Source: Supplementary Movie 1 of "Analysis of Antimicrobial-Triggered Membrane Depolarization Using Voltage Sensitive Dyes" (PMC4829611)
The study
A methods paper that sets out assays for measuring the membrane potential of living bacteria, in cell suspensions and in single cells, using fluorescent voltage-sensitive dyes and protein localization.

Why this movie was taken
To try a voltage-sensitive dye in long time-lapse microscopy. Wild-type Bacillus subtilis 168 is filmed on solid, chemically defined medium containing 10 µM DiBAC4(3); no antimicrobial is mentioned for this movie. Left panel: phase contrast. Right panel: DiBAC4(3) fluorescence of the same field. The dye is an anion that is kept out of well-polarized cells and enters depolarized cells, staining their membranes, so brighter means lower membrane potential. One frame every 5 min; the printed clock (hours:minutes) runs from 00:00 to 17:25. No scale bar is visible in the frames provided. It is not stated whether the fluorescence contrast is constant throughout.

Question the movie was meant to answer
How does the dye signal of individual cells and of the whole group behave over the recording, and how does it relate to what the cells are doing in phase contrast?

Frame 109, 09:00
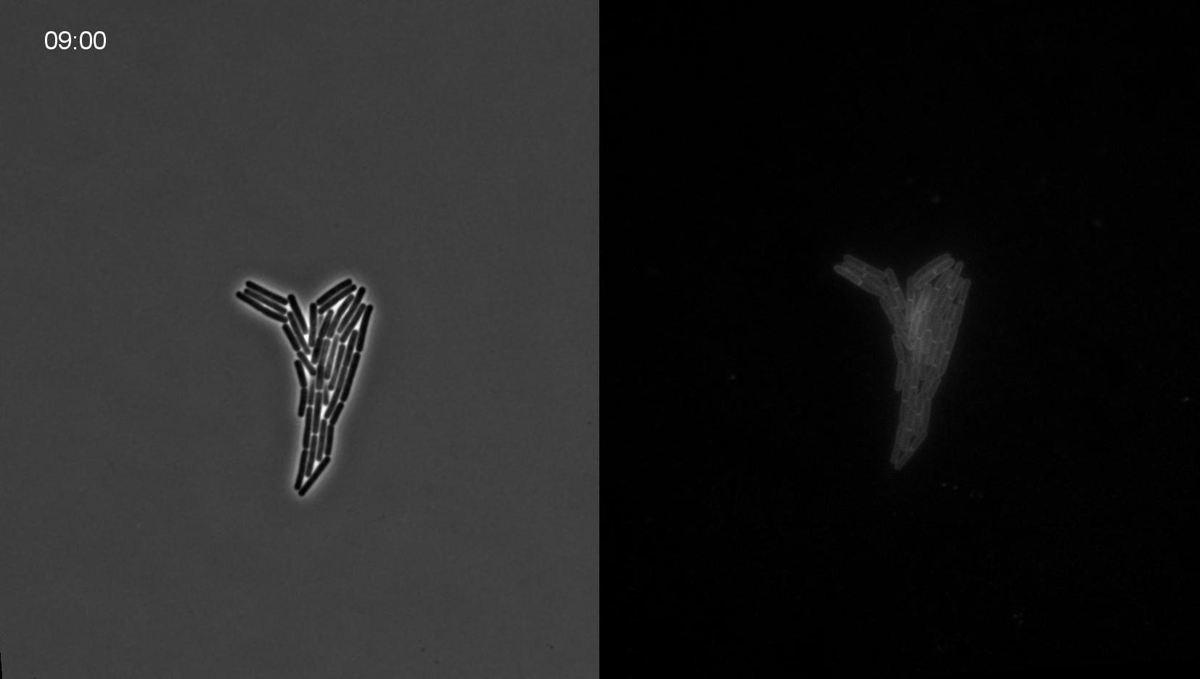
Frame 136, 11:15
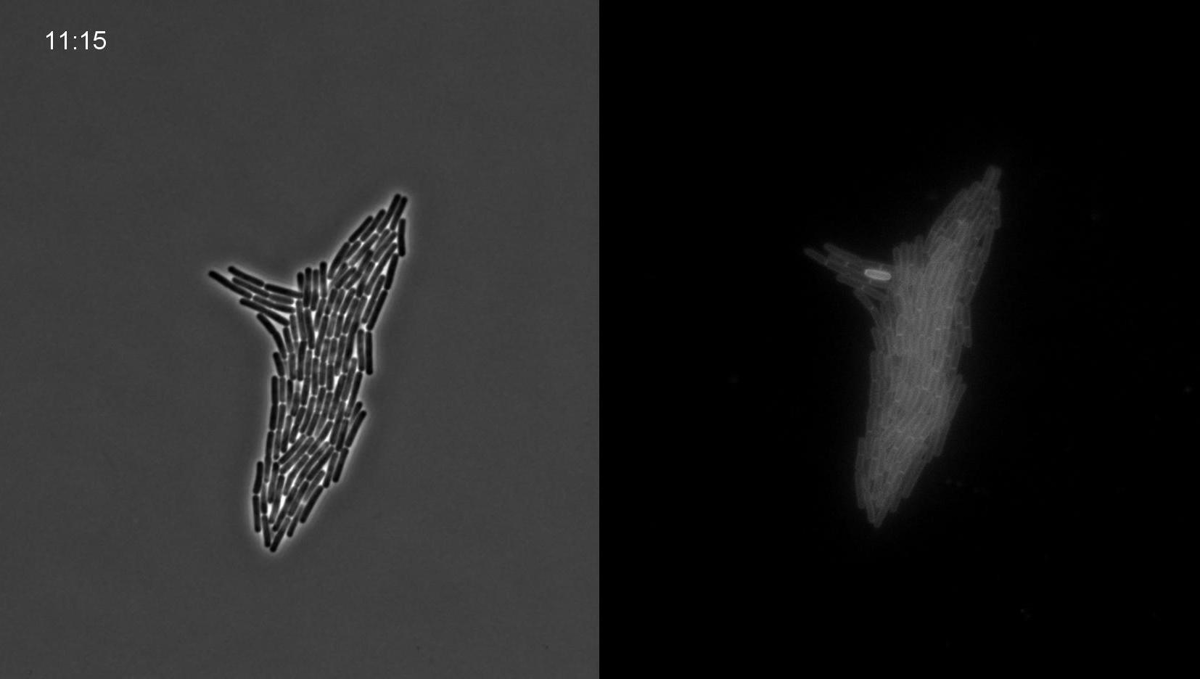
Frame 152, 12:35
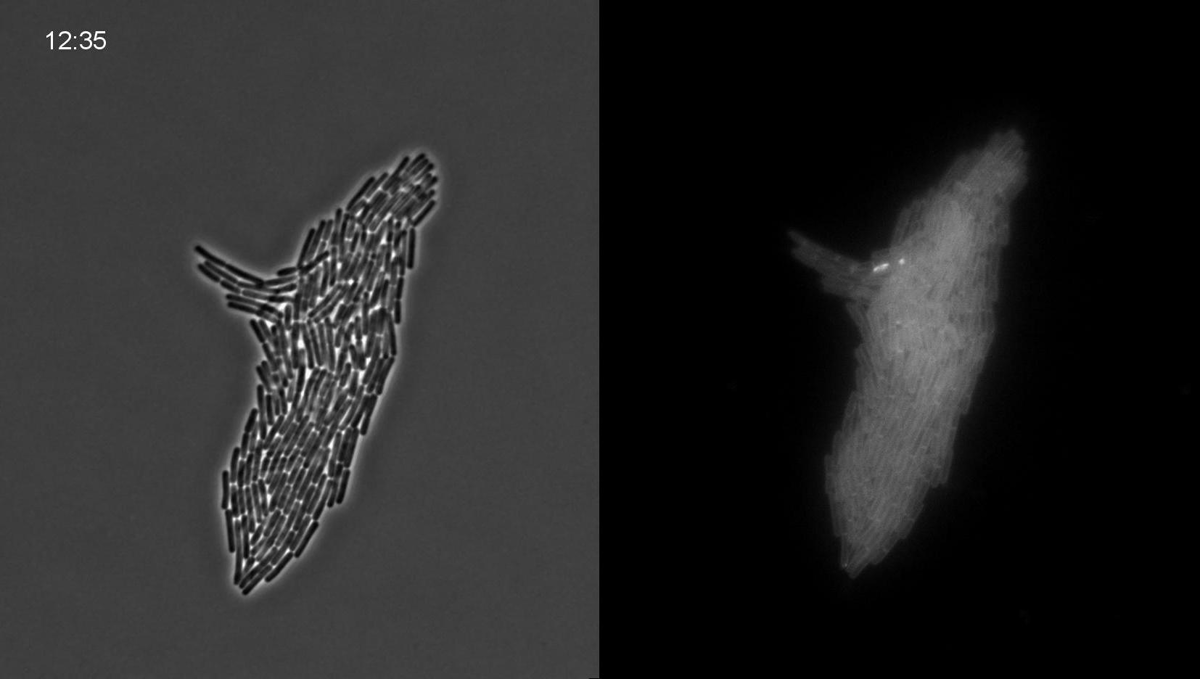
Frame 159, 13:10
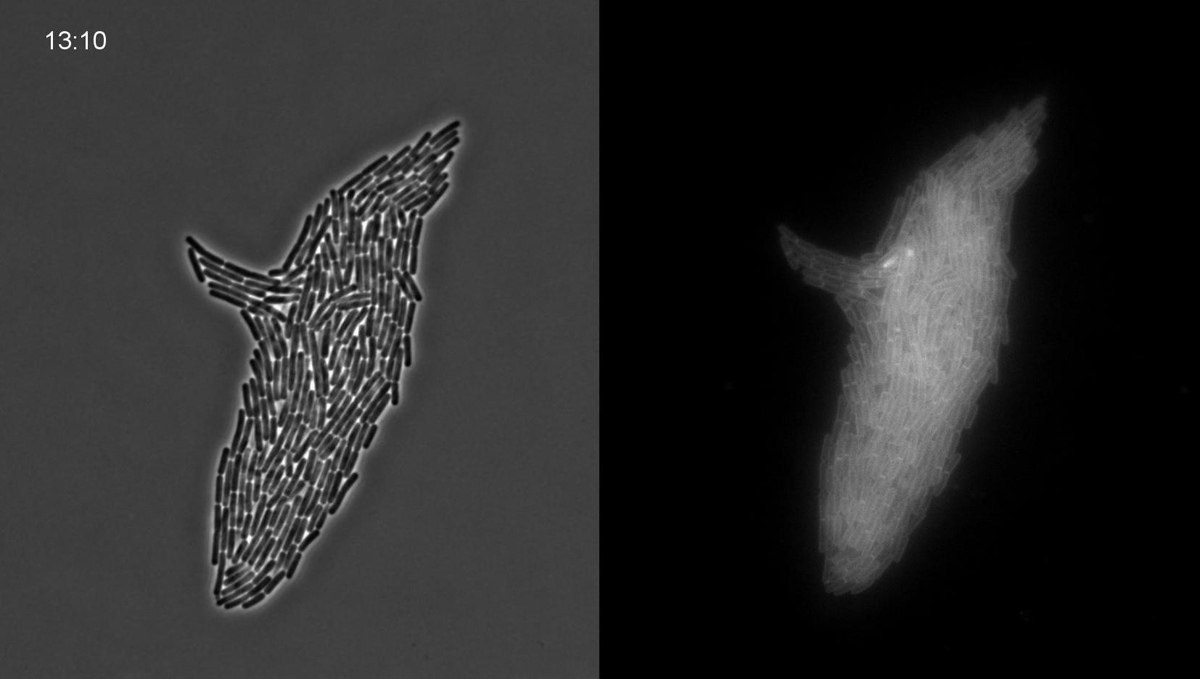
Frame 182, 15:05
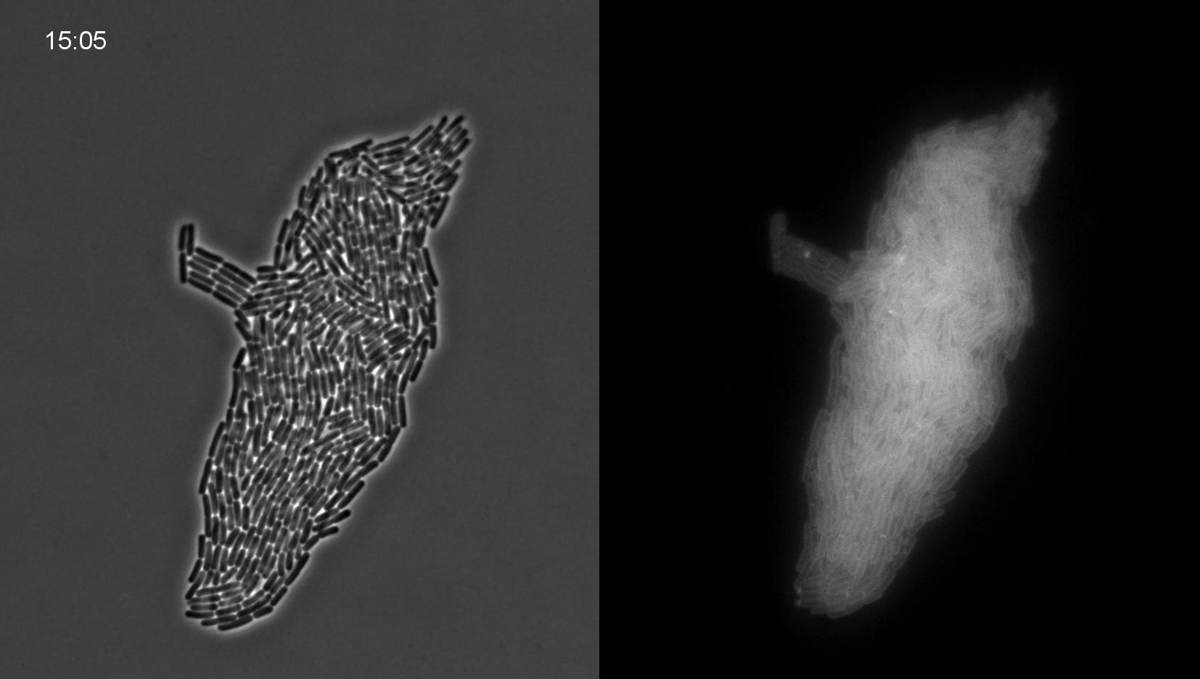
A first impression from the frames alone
Isolated cell fills with dye long before it loses phase density and collapses, without affecting touching neighbours. Seen: one rod indistinguishable at 10:30 brightens throughout from about 10:45, stops elongating, pales from about 11:40 and breaks into spots at 12:25 to 12:30, while touching cells stay dim and keep growing. Inference: membrane potential is lost nearly an hour before contents leak, so the first failure is energetic or ionic, not gross lysis. Spontaneous prophage induction, autolysin or wall failure, or photodamage could cause it. It is a single unprovoked death.

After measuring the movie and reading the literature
One cell takes up dye before it collapses
In one growing Bacillus colony, one cell stopped elongating at about the time a voltage-sensitive dye began to enter it, kept its rod shape and most of its density for over an hour, and then collapsed within five minutes while its sister stayed dim.

What cannot be tested comes first: there is one event, one movie, and no permeability dye, mutant or light control. The order of events is seen; the cause is not.

One short rod at the base of the side arm fills with DiBAC4(3) and later collapses. After aligning the panels, the bright object lies on a single phase-contrast rod throughout. A dyed septum separates it from its sister by about 10:00, some 40 minutes before anything goes wrong. It was elongating then (15.8 px at frame 122, 19.6 at 127, about 22-23 at 130-132). Dye entry starts at frames 129-130 (10:40-10:45) as a membrane ring, while the sister stays near 40-50. From frame 130 the dye outline no longer lengthens (27.5 to 27.8 px by frame 140), whereas a two-cell neighbouring row grows from 44 to 67 px. Arrest and dye entry coincide to within two or three frames.

Most phase density is kept at first: 35-42 from 128 to 142 against 29-34 in the sister, though a slight deficit exists by frame 134. At frame 141 (11:40) the dye steps up and a clipped polar spot appears for four frames; phase does not pale at that frame, and loss of the ring is partly focus-sensitive. Clear paling follows at 143-147. Between 150 and 151 the bright area falls from 168 to 71 px. Dye onset leads clear paling by about 65-85 minutes and collapse by about 105.

The description holds. The interpretation, energetic or ionic failure first, is only partly supported: gross lysis is late, but a voltage dye cannot separate lost potential from a small leak, and with CCCP permeabilisation precedes clear phase change in this species. Prophage lysis is disfavoured, since lambda depolarisation precedes lysis by about 19 s and PBSX deaths provoke vesicles in neighbours, but B. subtilis timing may differ. Photodamage alone is unlikely because neighbours with equal exposure grow on.

The source paper already shows the kind: Fig. 7 marks another cell that failed to grow, depolarised and stayed phase-dark among growing neighbours. Its text does not describe this cell or a collapse. A 2026 study reports phase-dark de-energised cells in untreated cultures with rising lysis and speculates that one leads to the other. This movie adds one timed example in a colony still doubling in about 110 minutes. No second whole-rod event was found. It is a new case of a known kind, n = 1.

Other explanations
1) Small leak or wall/membrane lesion from the start, with dye entering through damage. FOR: permeabilisation can precede phase change; slight paling by 134, 42 vs 29. AGAINST: a gradual 55-min rise with most density kept argues against a large hole before 11:40, not against a small one. Probability 0.3.
2) Spontaneous prophage lysis. FOR: 2.45% of wild-type cells had the PBSX lytic promoter on in LB; structurally intact vesicle-shedding cells and ghosts are described; a polar spot and a fragment are seen here. AGAINST: lambda depolarisation precedes lysis by about 19 s in E. coli (B. subtilis timing may differ); PBSX deaths provoke vesicles in neighbours, none noticed here. Probability 0.13.
3) Photodamage or dye toxicity. FOR: repeated excitation for over 10 h. AGAINST: sister and neighbours with the same dose grow on; a rare trigger is not excluded. Probability 0.05.
4) Optical artefact. AGAINST: signal confined to one registered rod over 21 frames. Probability below 0.02; late paling (148-150) is partly focus.
5) Sporulation or starvation programme. AGAINST: colony growth slows only after about frame 156; no forespore seen in this rod. Probability 0.01.

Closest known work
Nearest: PMC4829611 (source, opened). Same dye, strain and assay; 1 unprovoked, depolarised, phase-dark cell among growing neighbours. Differs: that cell never entered log growth and no collapse is shown.
PMC13749677 (opened, 2026): phase-dark de-energised cells in untreated B. subtilis, with lysis rising in parallel; the authors speculate that these cells autolyse. Differs: sampled snapshots (DiSC3(5)) plus bulk SYTOX lysis, mostly post-exponential, no untreated single cell followed to lysis in the passages read.
Left as new: the timed order, in one initially growing cell, of arrest with dye entry, phase-dark interval, paling and collapse.
PMC5589764 (opened): PBSX endolysin death, vesicles, ghosts, affected neighbours; SYTOX/FM4-64, no voltage dye in the passages read.
PMC10865782 (opened): lambda holin, depolarisation about 19 s before lysis, E. coli.
PMC13729185 (opened, keyword passages only): ytr operon mutants; no matching voltage time course seen.
PMC6511025, PMC11317493 (abstract listings only): membrane potential under external treatment.

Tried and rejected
Fixed panel offset: drifts, so registered per frame. Automatic segmentation merged arm cells. First phase tracking locked on the wrong rod in 128 and 145-150, discarded; a row trace followed the upper rod from about 125 on, discarded. The 'left' reference in a check slid off the sister after about 140; late references are the cells above and below. 'Dye entry minutes after birth': rejected, dye septum present about 40 min earlier. 'Length measured only after onset': fixed by measuring 122-132 (frames 128-129 failed). Second whole-rod event: none found, with the limits given. Late bright spots as further deaths: rejected, round or cap-shaped, resembling forespores. Literature searches found no published single-cell DiBAC death series in B. subtilis beyond the source; the search covers titles and abstracts only.

